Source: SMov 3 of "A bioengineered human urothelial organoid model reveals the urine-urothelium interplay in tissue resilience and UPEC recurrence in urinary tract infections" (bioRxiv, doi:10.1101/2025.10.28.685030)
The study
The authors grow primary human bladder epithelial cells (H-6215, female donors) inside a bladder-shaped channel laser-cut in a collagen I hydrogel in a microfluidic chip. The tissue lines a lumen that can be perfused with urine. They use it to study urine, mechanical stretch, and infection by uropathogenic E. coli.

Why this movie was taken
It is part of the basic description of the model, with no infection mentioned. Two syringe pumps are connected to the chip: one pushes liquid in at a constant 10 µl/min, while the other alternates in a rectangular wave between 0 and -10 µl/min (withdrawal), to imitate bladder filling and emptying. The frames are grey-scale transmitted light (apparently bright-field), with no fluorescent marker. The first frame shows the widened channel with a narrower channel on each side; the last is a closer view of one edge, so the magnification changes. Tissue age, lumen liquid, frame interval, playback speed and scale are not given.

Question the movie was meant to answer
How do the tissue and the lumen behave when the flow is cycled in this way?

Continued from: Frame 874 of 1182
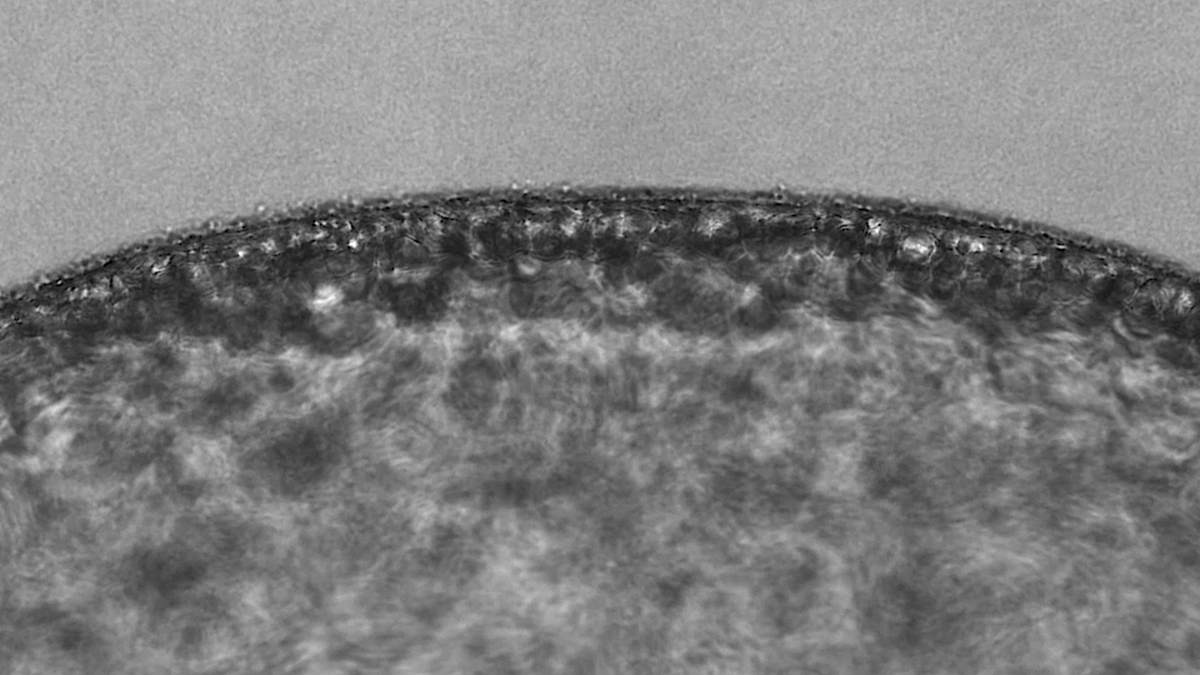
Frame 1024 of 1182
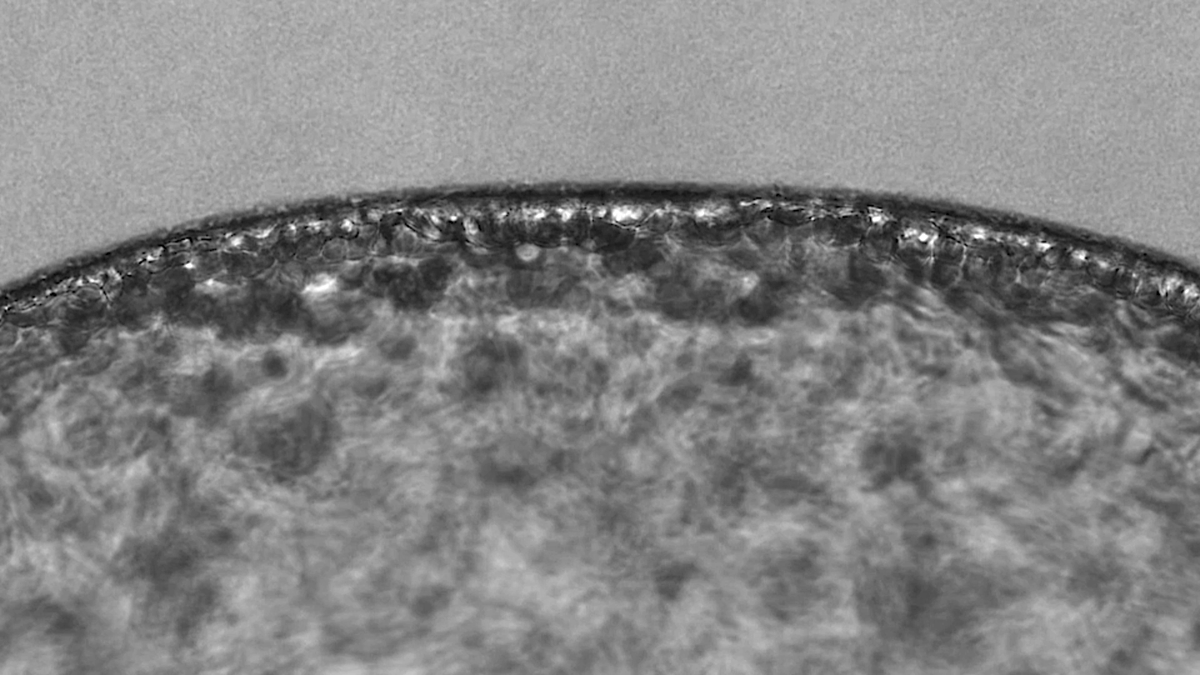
The mini-bladder reaches its peak, in this enlarged view of the same cycle, and just begins to empty. With inflow unopposed, the lining creeps outward more and more slowly, pauses, then eases back, giving up more than half of the small distance gained in this interval. Withdrawal has probably resumed, with tubing compliance delaying the response.

The lumen-side cells shift outward more than the basal edge, so the edge-on lining narrows slightly, the reverse of the previous stage. This fits epithelial flattening, or unfolding inward of the edge. It stays continuous and shows sharper cell outlines and bright spots. Face-on patches well inside the chamber shift with it. Chip drift is unlikely to explain this, because in the wide view of the same moments the two side walls moved in opposite directions by similar amounts; stretch of the floor or roof lining is more likely.

The collagen rim loses its granular specks and remains a thin, dark line even after the small inward movement, so its re-expansion has not clearly started. Sharper cells alongside a blurrier rim could also reflect a focus shift. No tear or detachment is visible.

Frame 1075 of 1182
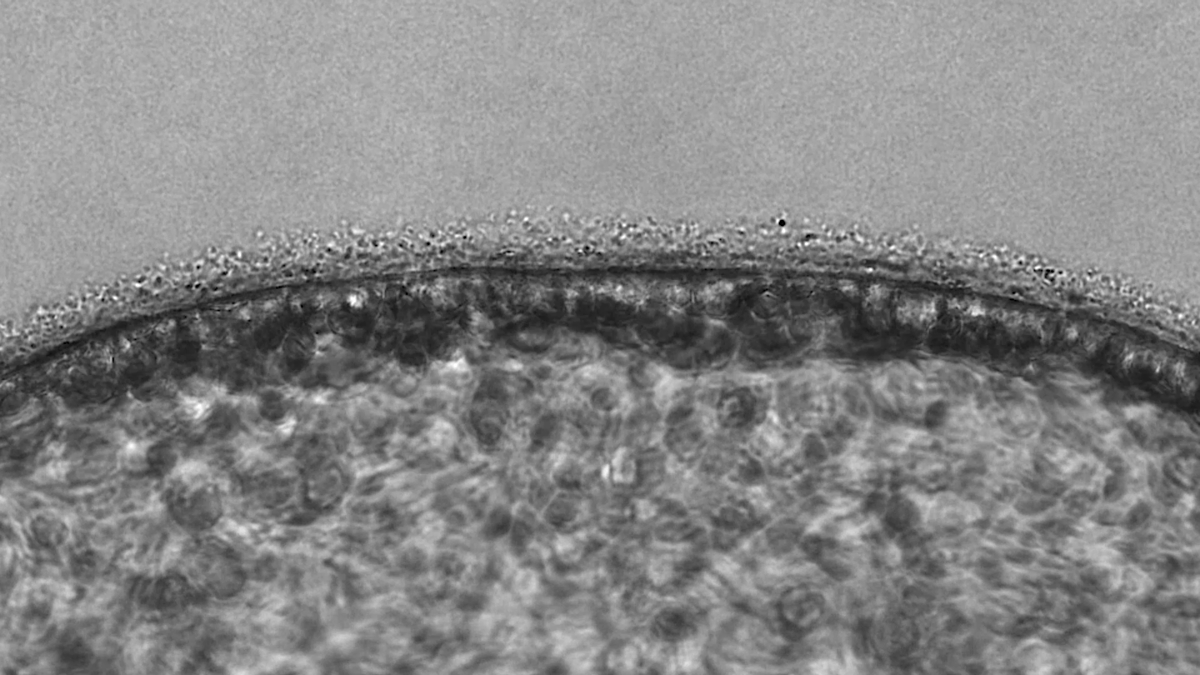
The mini-bladder now clearly empties, in the same cycle seen closer up: withdrawal has probably resumed, and falling luminal pressure lets the stretched collagen recoil. The lining eases inward slowly, speeds up, and begins to slow by the end.

The compacted rim reopens several-fold and regains its granules, first along its outer edge and then throughout, so this soft zone recovers much of its thickness. The rim's outer edge also moves inward, by a little less than half the basal edge's displacement. In the wide view of the same moments both walls moved inward together about a steady midline, so this shared movement is mainly recoil of collagen beyond the rim rather than chip drift.

The edge-on epithelium darkens from separate units into a dense band, yet narrows because its basal edge travels farther than its lumen-side border. This fits the wall tilting back and cells crowding. Face-on cells regain clear outlines, and a bright pair reappears, supporting floor or roof return toward focus. The lining remains continuous.

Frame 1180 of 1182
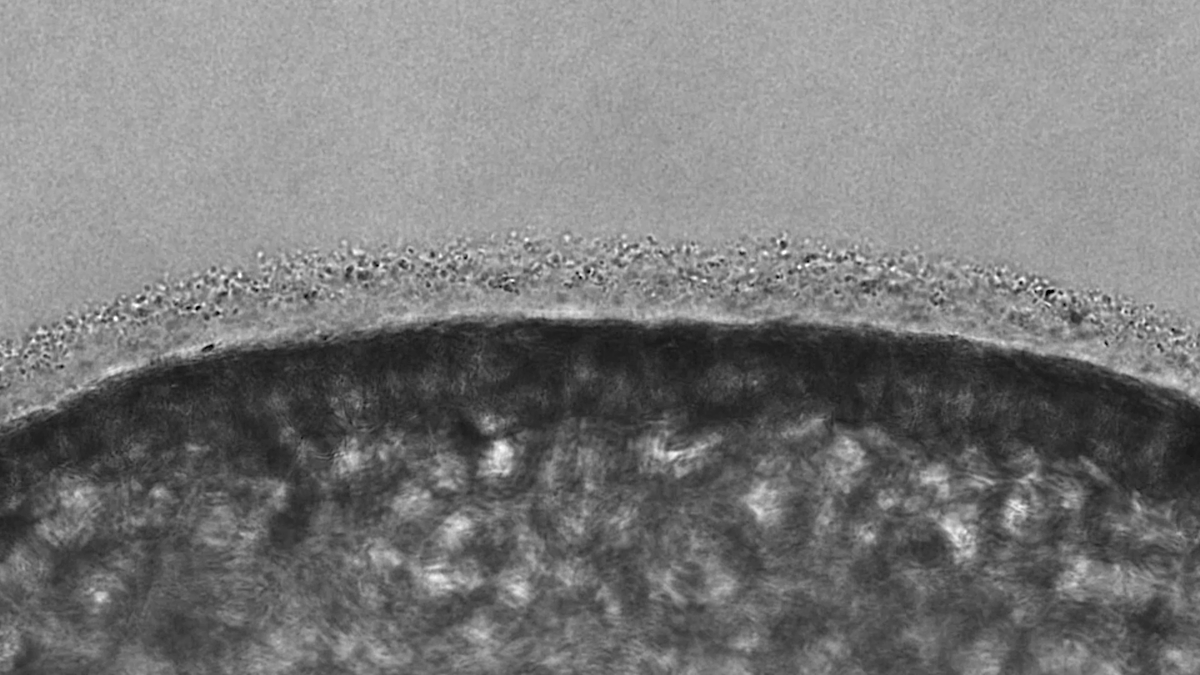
The mini-bladder finishes emptying in this enlarged view: elastic recoil of the collagen draws the lining inward, slows steadily and is almost still for the last third of the interval, probably as luminal pressure and recoil rebalance. The granular rim widens by roughly half and its smoother inner zone reappears, returning to the thickness it had before filling, so its compaction is largely reversible over this cycle. A thin bright line at the basal edge is probably refraction, though a narrow space between lining and gel cannot be excluded.

The edge-on epithelium now thickens by about a quarter and loses its separate units in a dense band. Its lumen-side border now moves inward farther than its basal edge, consistent with cells crowding and growing taller, although wall tilt still contributes. A bright cell or cell group re-emerges beside it as the lining folds back.

Face-on cells stay clear, then blur together into bright patches, probably because floor or roof passes beyond focus. The lining shows no visible tear through this one cycle, shown at two magnifications; repeated stretching and barrier function are untested here.

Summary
A human bladder epithelium lines a lumen in soft collagen. Pumped fluid supplies the filling pressure, and elastic recoil of the collagen probably does the emptying that detrusor muscle does in a bladder. The movie shows one cycle twice. In the wide view the lining creeps outward at first, carrying the granular collagen rim with it, then swells quickly and crushes that rim. From frames 1 to 301 the chamber widens by about 19% and the necks by about 68%; at the peak, near frame 381, the figures are about 21% and 79%. The edge-on lining opens into cell-sized units. The lumen then recoils and is nearly still by about 545. From 569 the movie returns to its opening image and zooms in; the close-up (about 600 to the end) replays the same cycle at nearly threefold magnification. It is not a second cycle. Real time is unknown.

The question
The movie answers this partly. It clearly shows that the lumen swells and recoils, and that the epithelium follows without visible tearing (frames 1, 301, 381, 451, 541; enlarged in 641, 874, 1180). After emptying, the chamber is within 1% of its opening width, the necks within about 3%, and the bright-cell pattern is back in place, so deformation is almost fully reversible over this cycle. It is not purely elastic: at the same lumen width the rim is thinner during emptying than during filling. The opening of the edge-on lining suggests that cells flatten and unfold, but wall tilt and focus prevent a measurement of cell thickness.

The movie does not show pump state, pressure or time, so linking filling to zero withdrawal is an inference. It cannot show membrane insertion, junction changes, barrier function, repeatability or durability. What the rim is made of is also open: a similar mini-bladder filmed during growth has no such broad rim.

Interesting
1. The necks strain proportionally more, yet chamber and neck walls move outward by similar distances (frames 1, 301, 451). A soft rim of constant thickness could explain this: the same compaction is a larger fraction of a narrow tube. Alternatively, the chamber may swell mainly in depth, because a stained mini-bladder from this study is flat and wide at the chamber and rounder at the necks. The pattern is certain, the cause is not. Image the cross-section during filling, and track beads in the gel.

2. Bright cells or cell groups return to the same positions after emptying (frames 1, 541), although the pattern is unrecognisable at the peak. Neighbours probably stay attached and stretch without rearranging. I am moderately sure, for one cycle. Label membranes and nuclei, then track cell shape in three dimensions through several recorded cycles.

3. The lumen empties although equal inflow and withdrawal should only hold volume, filling nearly plateaus, and the rim reopens with a lag. Fluid may seep through epithelium and collagen or escape through tubing. In theory, fluid driven outward into a soft porous wall deforms it and changes its permeability (PMC5454344), so a water-filled gel could contribute to all three. This is uncertain. Record pressure and actual flows, perfuse fluorescent dextran, and compare intact with junction-disrupted tissue.

